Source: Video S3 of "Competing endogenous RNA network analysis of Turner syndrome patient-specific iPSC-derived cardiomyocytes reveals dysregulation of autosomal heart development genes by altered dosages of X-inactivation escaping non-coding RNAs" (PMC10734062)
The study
The authors make induced pluripotent stem cells (iPSCs) from blood cells of healthy 46,XX women and of women with Turner syndrome (45,X), differentiate them into cardiomyocytes in culture, and compare the cells' behaviour and their coding and non-coding RNAs. They also test one long non-coding RNA, lnc-KDM5C-4:1, hosted by an X-linked gene that escapes X-inactivation, by knocking it down.

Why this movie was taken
It is the control in the knockdown test. Wild-type human iPSCs were transduced with a lentivirus expressing a nonsense control shRNA (sh-NC), then taken through the stepwise cardiomyocyte differentiation protocol and filmed on day 8. Companion movies show wild-type cells with the shRNA against lnc-KDM5C-4:1 and Turner syndrome cells. Single panel, greyscale transmitted-light view of a living culture; no fluorescent marker is described. The blue strip at the top is not part of the specimen. 69 frames; frame interval and scale are not given.

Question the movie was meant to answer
Do control-shRNA wild-type cells contract spontaneously on day 8, and if so where in the field, how often and how regularly?

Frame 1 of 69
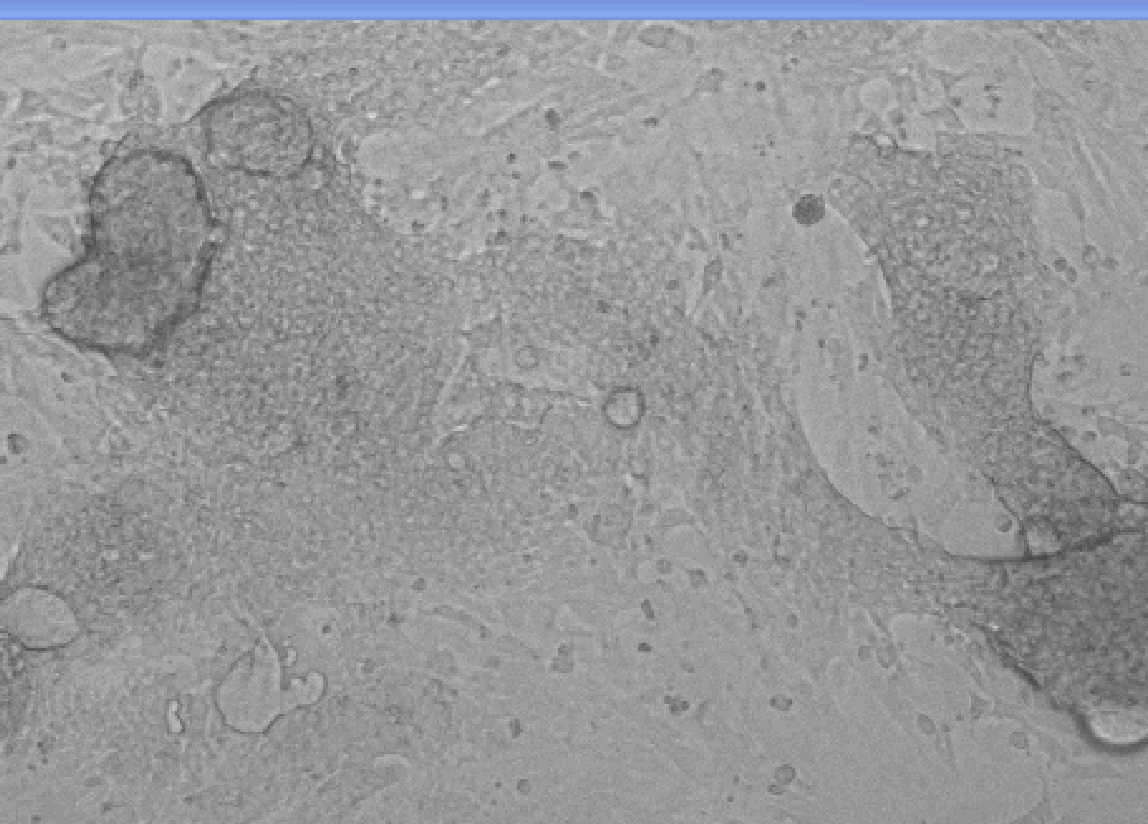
By day 8 this culture has sorted itself into tissue of unequal thickness. Compact, cobblestone-like cells form broad multilayered sheets, ridges and rounded mounds, while flat, spread cells occupy the thin ground between them, with smooth-edged gaps where a sheet has pulled back or never closed. Without a marker, cell identity is a guess: in other iPSC cardiac differentiations the dense areas usually hold the cardiomyocytes, and the flat, elongated cells are often fibroblast-like or other mesodermal derivatives. Small dark, rounded bodies scattered on top are probably dead cells, common in these protocols.

Young cardiomyocytes typically beat without a nerve supply. Pacemaker currents and calcium cycling from the sarcoplasmic reticulum trigger action potentials, calcium entry releases more calcium, and this drives myosin along actin in the new sarcomeres. Gap junctions pass the excitation on, so a connected patch shortens together and tugs its passive neighbours.

The control shRNA tests whether viral transduction and hairpin expression alone leave this program intact, giving the baseline for lnc-KDM5C-4:1 knockdown. One frame cannot show beating or separate contracted from relaxed tissue. The dark-rimmed, two-lobed mound beside a dense sheet, and the thick ridges across the field, are places where contraction could show.

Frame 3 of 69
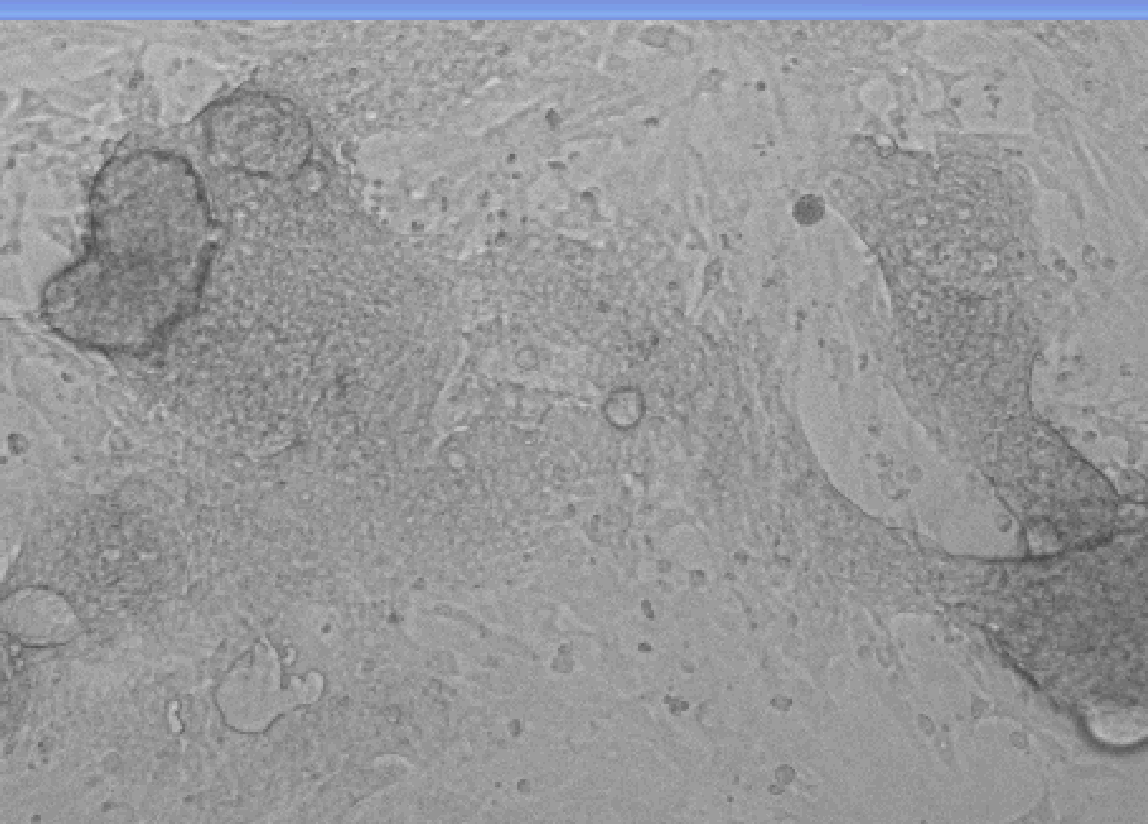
The culture starts to contract at the end of this interval. Frame 2 is still relaxed, but by frame 3 the cobblestone sheet beside the two-lobed mound is shortening: its part near the smaller rounded mound slides inward while its opposite edge slides the other way to meet it, each by less than 0.2% of the field width. The dense patch at the small rounded gap on the mound's side draws that gap's margin toward itself, so the lower edge looks flatter. The two-lobed mound, the thick ridge across the field and the thin, flat ground have barely moved.

Two parts of one sheet moving toward each other cannot be stage drift, and this points to cells generating force within the sheet. Cardiomyocytes firing together would do this: calcium entering and released from the sarcoplasmic reticulum lets myosin pull on the new sarcomeres, and junctions between the cells add their small shortenings together. The early movers are probably the first to be excited or the quickest to shorten, although motion alone does not locate the pacemaker.

One onset, not yet followed by a return, does not show a beat.

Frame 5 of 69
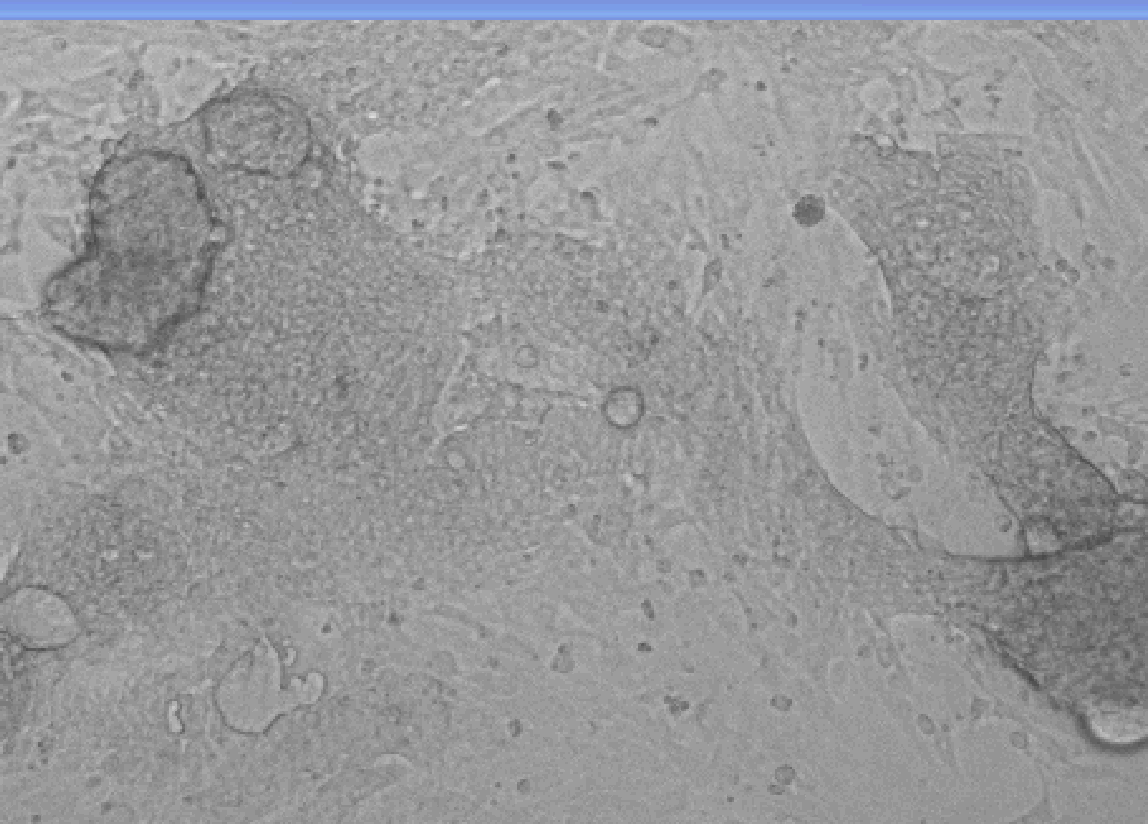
The culture contracts as a whole and is already relaxing by frame 5. At frame 4 nearly all the dense tissue is displaced: the two-lobed mound is pulled toward the adjoining sheet, the tissue in the middle of the field moves the other way, toward that sheet, and the two ends of the cobblestone sheet beyond the long gap draw together. The central ring, the isolated dark sphere, the margin of the long gap and the thick ridge move too. The flat, thin ground hardly shifts, and neighbours move in opposite directions, so this is tissue shortening and not stage drift.

By frame 5 the sheet beside the mound, which led at frame 3, and the middle of the field have nearly returned. The mound's pointed lobe is still drawn in, the smaller rounded mound has swung back past its resting place, and the sheet beyond the long gap is still shortened. The small rounded gap has recovered its outline.

This order, mound-side sheet first and mound and far sheet last, fits excitation passing between cardiomyocytes through gap junctions. Slower mechanical pulling by the first patch could add to the delay, especially for the bulky mound. The quick release in the leading sheet suggests cytosolic calcium is cleared within a frame or two.

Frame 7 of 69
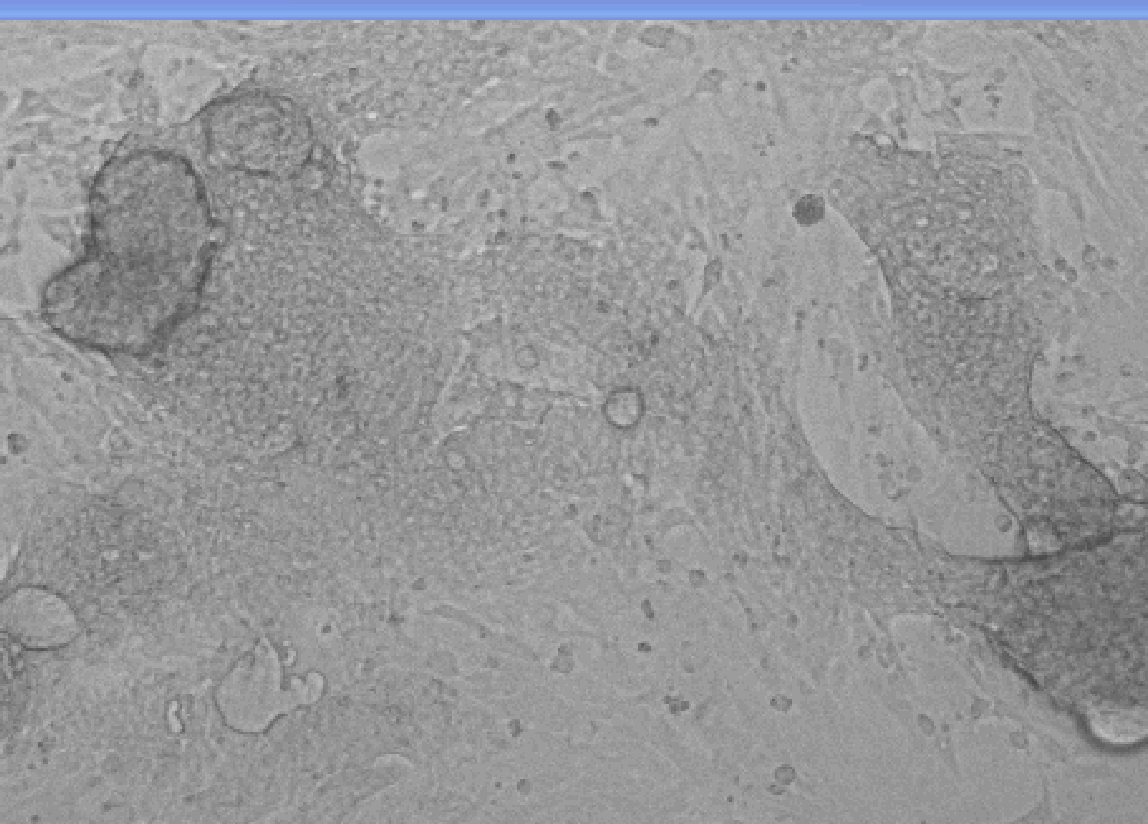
The culture relaxes completely. By frame 6 the two-lobed mound's pointed lobe has moved back out, the smaller rounded mound has returned toward the sheet, and the late-relaxing cobblestone sheet beyond the long gap is at its resting length; frame 7 shows the same state. The isolated dark sphere and the small rounded gap are also back to their starting places.

The full cycle, from the first shortening at frame 3 to rest at frame 6, took only about three frames and ended where it began. Such a quick, field-wide excursion fits a cardiac twitch better than slow recoil or crawling cells. As calcium is pumped back into the sarcoplasmic reticulum and extruded, cross-bridges detach, and the stretched attachments and elastic sheet draw the tissue out again.

One excursion gives neither a rate nor a rhythm. The thick ridge across the field moved only about half as far as the sheet and mound, so it may have been a passive passenger.

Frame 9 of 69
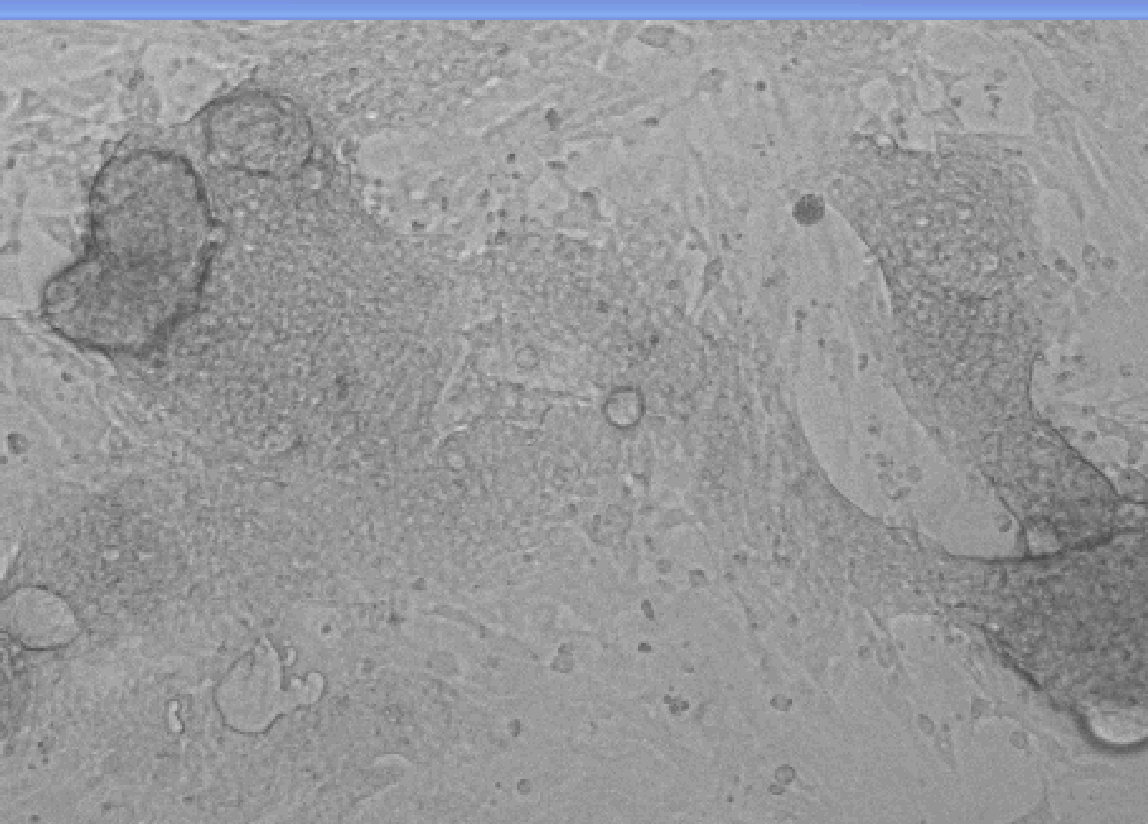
The culture is quiet over this interval. The two-lobed mound and the smaller rounded mound beside it stay where they were after relaxing by frame 7. The sheets, central ring, long gap and thick ridge show no displacement either.

The mound settled and did not keep drifting outward, which fits a relaxed tissue held at its resting length by passive tension. The cardiomyocytes are probably now between beats, with cytosolic calcium low and any pacemaker-like cells depolarising slowly toward threshold. The pause lasts longer than the contraction did, as diastole usually does in slowly beating young cardiac tissue. A second contraction is needed before rate or regularity can be judged.

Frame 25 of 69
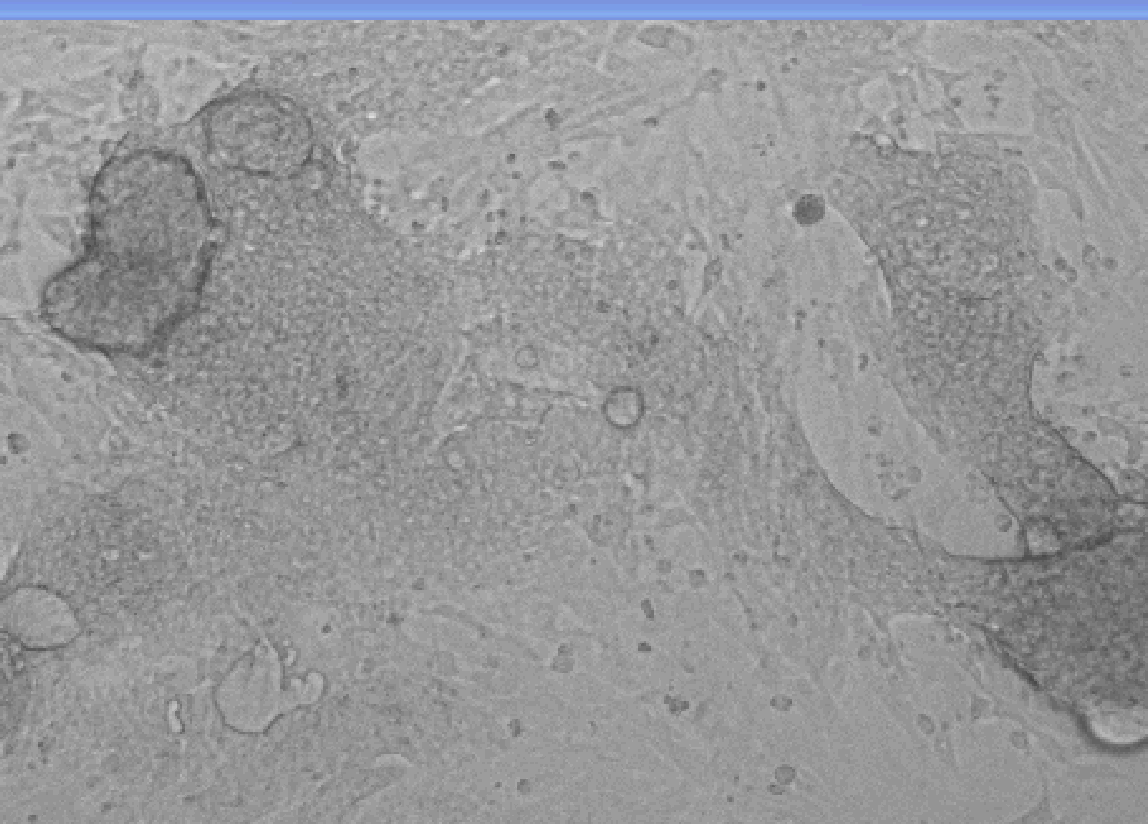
The culture beats twice more over this interval, around frames 12–13 and 20–21, and is fully relaxed again by frame 25. Each time the cobblestone sheet beside the two-lobed mound shortens first, pulling the smaller rounded mound and the bead at its base in by up to about 0.3% of the field width. The two-lobed mound follows about a frame later, shifting toward the sheet with its pointed lobe drawn in, and the sheet beyond the long gap reaches its greatest movement in that same later frame. Before that the far sheet's upper end is briefly displaced the opposite way, as if stretched by tissue that shortened earlier.

The same sequence in all three beats so far makes one shared trigger more likely than separate patches firing by chance. Coupled cardiomyocytes probably carry the excitation across the field, while the mound may only be towed. Successive beats are about 8.5 and 8.1 frames apart, so pacemaker cells seem to reach threshold at nearly even times.

The tissue is still for five or six frames between beats and keeps its resting outline, with no contracture, tearing or spreading. Junctions and attachments hold, and calcium is cleared effectively.

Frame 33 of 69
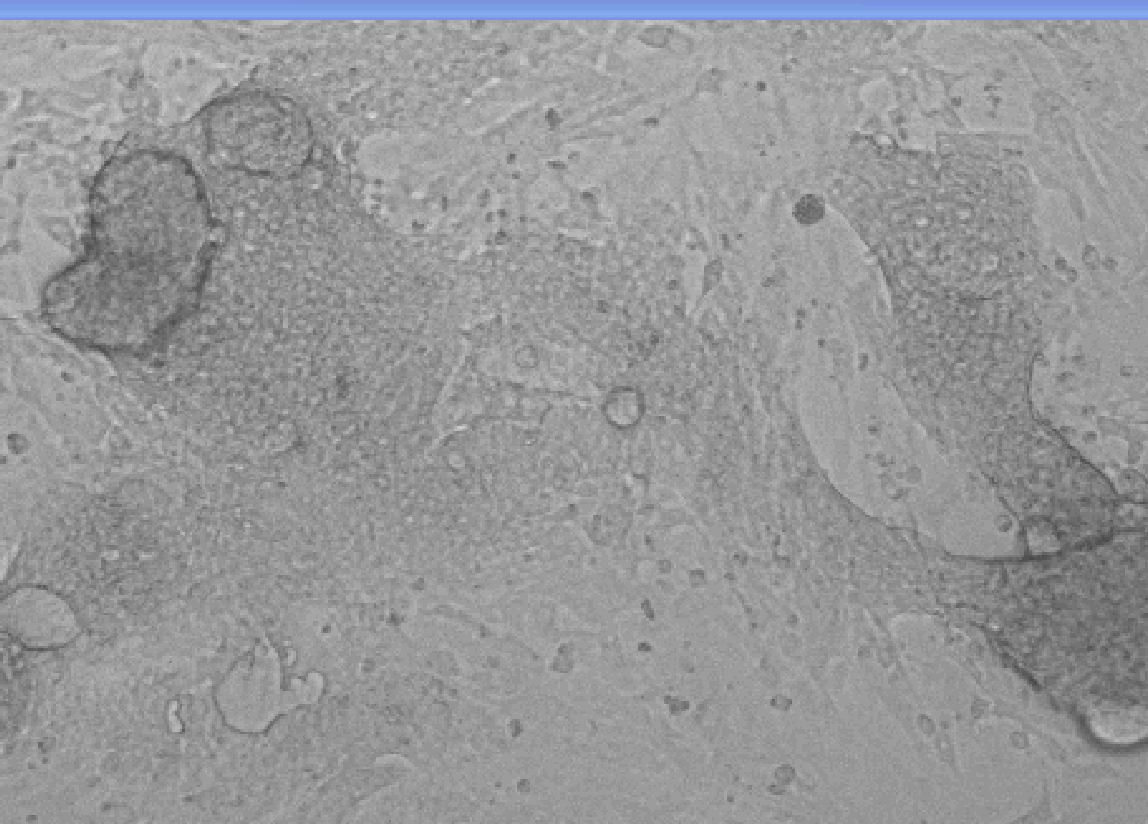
The culture beats once more, at frames 28–29, and is back at rest by frame 31. The sheet beside the two-lobed mound shortens at frame 28 while the mound is still in place. A frame later the mound is drawn toward the sheet, the tissue in the middle of the field moves to meet it, and the sheet beyond the long gap shortens between its two ends. The thick ridge also shifts, by less than half as much as the leading sheet.

This beat comes about 8.1 frames after the last, almost the same interval as before, and its order is unchanged. A steady interval and a fixed order suggest that one site, or one tightly coupled group, keeps leading, and that the control hairpin has left excitation, contraction and calcium clearance working together. Through frames 31–33 the mound, rounded gap, long gap and ridge match their earlier outlines, so relaxation is again complete.

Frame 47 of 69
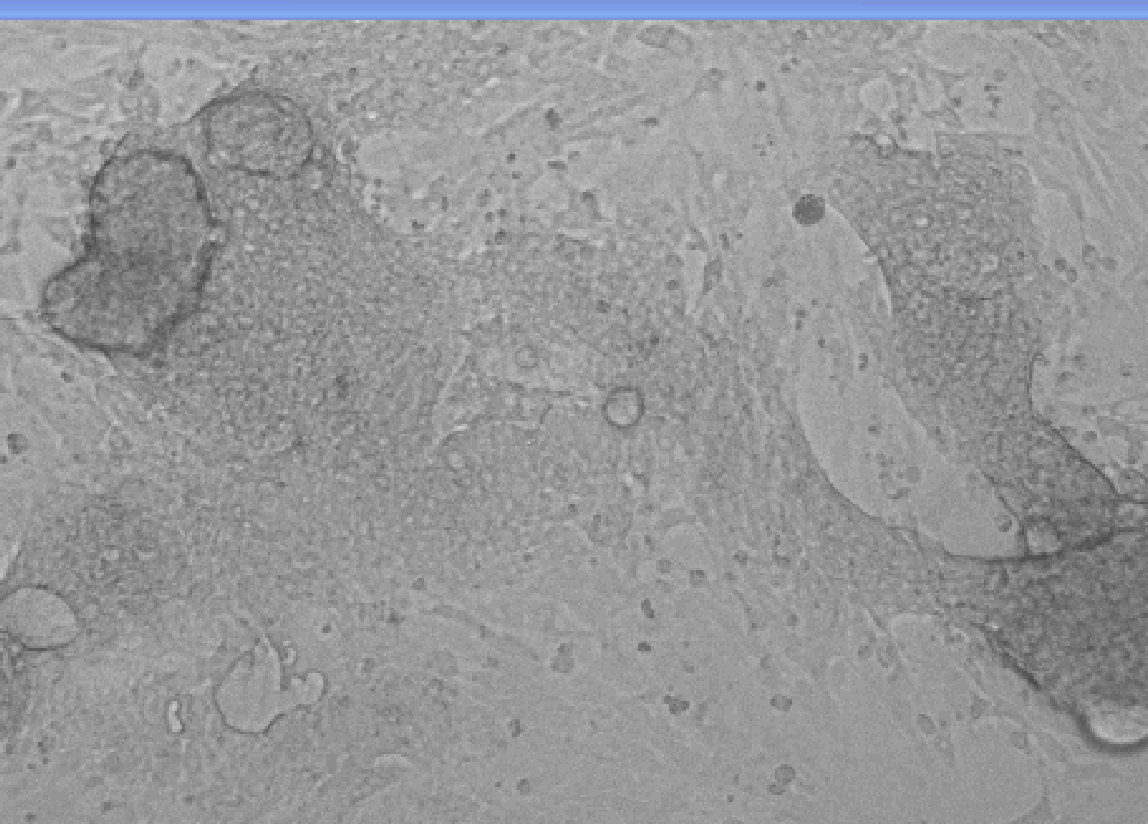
The culture contracts twice over this interval, at frames 36–37 and 44–45, and rests in between. In both beats the mound-side sheet shortens first, pulling the smaller rounded mound inward, and the two-lobed mound and its pointed lobe follow a frame later. The sheet beyond the long gap and the ring in the middle of the field also move most in that second frame. By frame 47 everything is back in place.

The intervals are about 7.8 and 8.0 frames, so the rhythm remains nearly even, and the displacements are as large as in earlier beats. Steady size suggests that the sarcoplasmic reticulum refills between beats and that no part of the tissue is tiring or dropping out.

The thick ridge moves with each beat, but its body shifts less than a third as far as the leading sheet. It may hold few cardiomyocytes, or be stiff and firmly anchored; pulling by its neighbours would look the same.

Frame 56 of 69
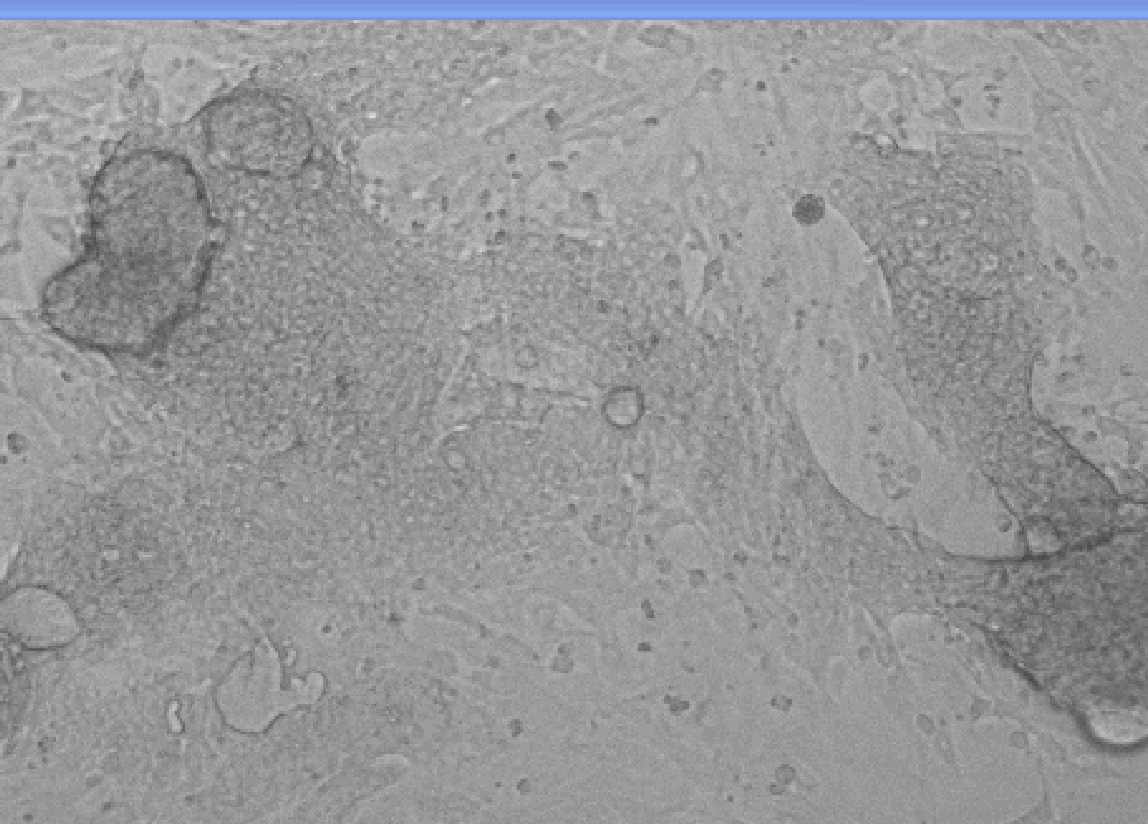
The culture beats again at frames 51–53, and this beat is caught in three stages. At frame 51 the sheet beside the two-lobed mound is shortening and the dense patch by the small rounded gap pulls that gap's margin, while the mound has not moved. At frame 52 the sheet is near its greatest shift and the mound and the middle of the field have joined. At frame 53 the sheet is recovering, while the mound's pointed lobe and the sheet beyond the long gap are still displaced. All are at rest by frame 55.

The same three-stage order was seen in the first beat, so the delay across the tissue is a stable feature. It fits conduction from cell to cell, with the mound towed late. The beat follows the previous one by about 7.5 frames, slightly sooner than the usual eight, which is too little to call a change of rate.

The tissue again recovers fully, with no lasting shortening, so calcium clearance keeps pace.

